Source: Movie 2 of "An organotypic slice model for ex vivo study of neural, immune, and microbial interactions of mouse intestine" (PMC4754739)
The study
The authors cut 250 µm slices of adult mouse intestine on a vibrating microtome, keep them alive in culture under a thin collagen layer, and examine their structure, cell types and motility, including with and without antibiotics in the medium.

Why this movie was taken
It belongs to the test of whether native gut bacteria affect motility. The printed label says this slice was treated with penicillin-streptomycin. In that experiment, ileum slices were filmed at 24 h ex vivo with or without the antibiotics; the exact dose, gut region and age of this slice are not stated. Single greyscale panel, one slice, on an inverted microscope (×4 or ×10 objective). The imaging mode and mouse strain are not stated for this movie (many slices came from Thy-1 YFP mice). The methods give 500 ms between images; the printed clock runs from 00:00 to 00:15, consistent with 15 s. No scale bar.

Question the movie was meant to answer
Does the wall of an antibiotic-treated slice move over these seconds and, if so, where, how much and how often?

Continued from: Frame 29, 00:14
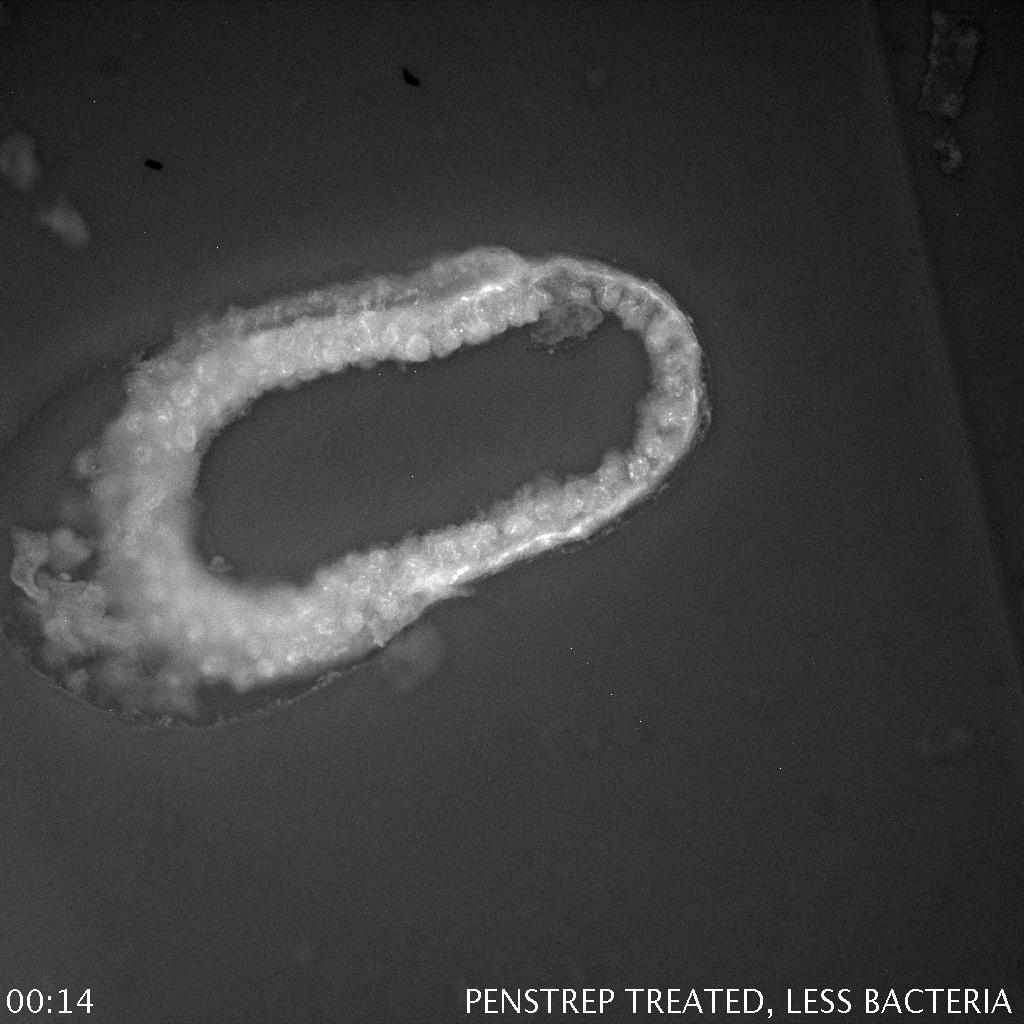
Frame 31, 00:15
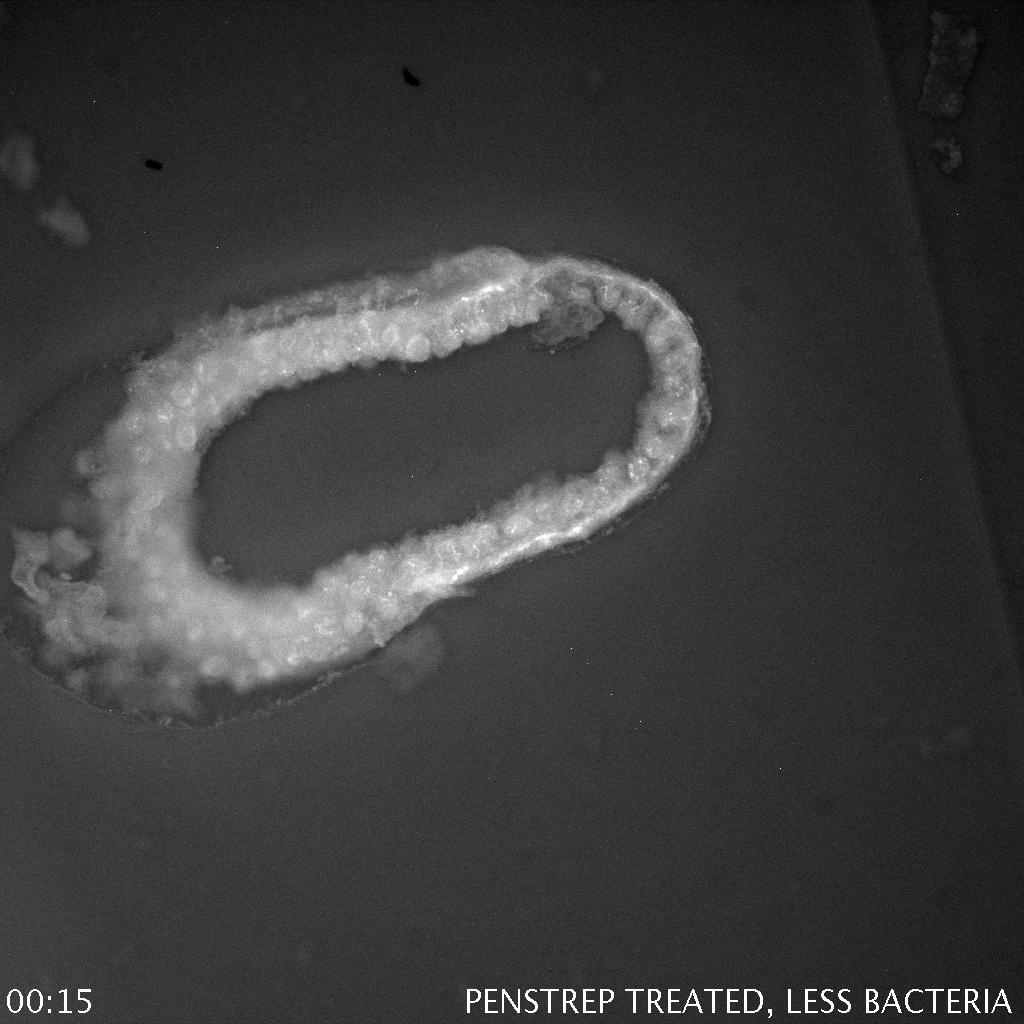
The wall ends the recording without another strong contraction. The mucosa at the junction edges forward again by 00:15, by about 0.15% of the lumen's length, on time for the next small cycle. The broad-end shoulder and the lumen outline hold their places, so the creep there has nearly paused.

The slice therefore pulled strongly once, by just under 2% of the lumen's length along one stretch of wall, and twitched about every 2.4 s in a neighbouring segment at a fifth of that size or less. That interval, near 25 per minute, is close to but slower than contractions in intact mouse intestine, 32 to 44 per minute (PMC7817771), so weak slow-wave pacing is the likeliest source; cooling or loss of pacemaker cells could slow it. The large pull began as filming started, so a disturbance could have helped trigger it. In intact intestine, nitrergic neurons gather contractions into clusters about a minute apart (PMC7817771), so 15 s could also fall mostly in a gap. Measuring any effect of fewer bacteria needs longer recordings of several matched slices; blocking nerves with tetrodotoxin would show whether neurons gate the large pull.

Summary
This slice is a ring of gut wall in which circular muscle can shorten and drag the mucosa. In intact gut, interstitial cells of Cajal pace that muscle and myenteric neurons gate its contractions. Within the first second, the long wall backed by loose tissue slid along the ring toward the narrow end, by just under 2% of the lumen's length, and the lumen's area fell by about 2%. The pull lost some 40% of its size by 00:02 and was almost over by 00:03, as expected of a weak phasic contraction. No comparable pull followed.

A much weaker movement continued. Where the long wall meets the narrow end, the mucosa advanced and retreated by 0.1 to 0.3% of the lumen's length about every 2.4 s, probably a trace of slow-wave-paced contraction. Meanwhile the broad end crept outward in small steps, its shoulder by nearly 2% of the lumen's length, and its loose tissue blurred as it slid away from the lumen. The narrow end and the opposite wall stayed nearly still.

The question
The antibiotic-treated wall moves, but weakly and locally: one brief pull of just under 2%, then small twitches near 25 per minute in one short segment. No movement travels around the ring and the lumen never closes. The companion antibiotic-free slice, filmed for the same time, moves more: its free end is displaced by about 3 to 4% of its lumen's length, seven times in 15 s, about every 2.3 s. The interval is similar and the strength differs, as if pacing persisted in both while force was lower in the treated slice. That is one slice of each, and they also differ in muscle rim and anchoring, so the pair cannot show that fewer bacteria caused the difference. The treated slice's large pull began as filming started, so a disturbance remains possible.

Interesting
The faint rhythm sits beside a region that does not move at all, which argues against stage vibration. I am fairly sure of the movement, but less sure of its regularity, because it covers only about six unequal cycles. Calcium imaging of muscle at ten frames per second, before and after nifedipine, which blocks L-type calcium channels, would show whether each advance is a muscle twitch.

In both slices the end that fits snugly in what is probably the embedding gel stays still, while the end that has pulled away from the gel moves. Anchoring may therefore hide contraction, or muscle may have been lost where the wall is still. The contrast is clear but its meaning is uncertain. Freeing the slice from the gel, followed by Kit and smooth-muscle actin staining, would show whether the still muscle is inactive or restrained.

The broad end creeps outward and never returns. Shortening of circular muscle should pull it inward, so viscoelastic settling or loss of tone is more likely. I am sure of the creep but not of its cause; repeated z-stacks with and without nifedipine would help.

The mucosa shows rounded units without long villi, and a clump stays beside it near the narrow end. This could mean villus loss with shed epithelium or mucus, or a colonic slice. I am moderately sure of the shape only. EpCAM, mucin and cleaved caspase-3 staining, compared with fresh slices from known regions, would help.

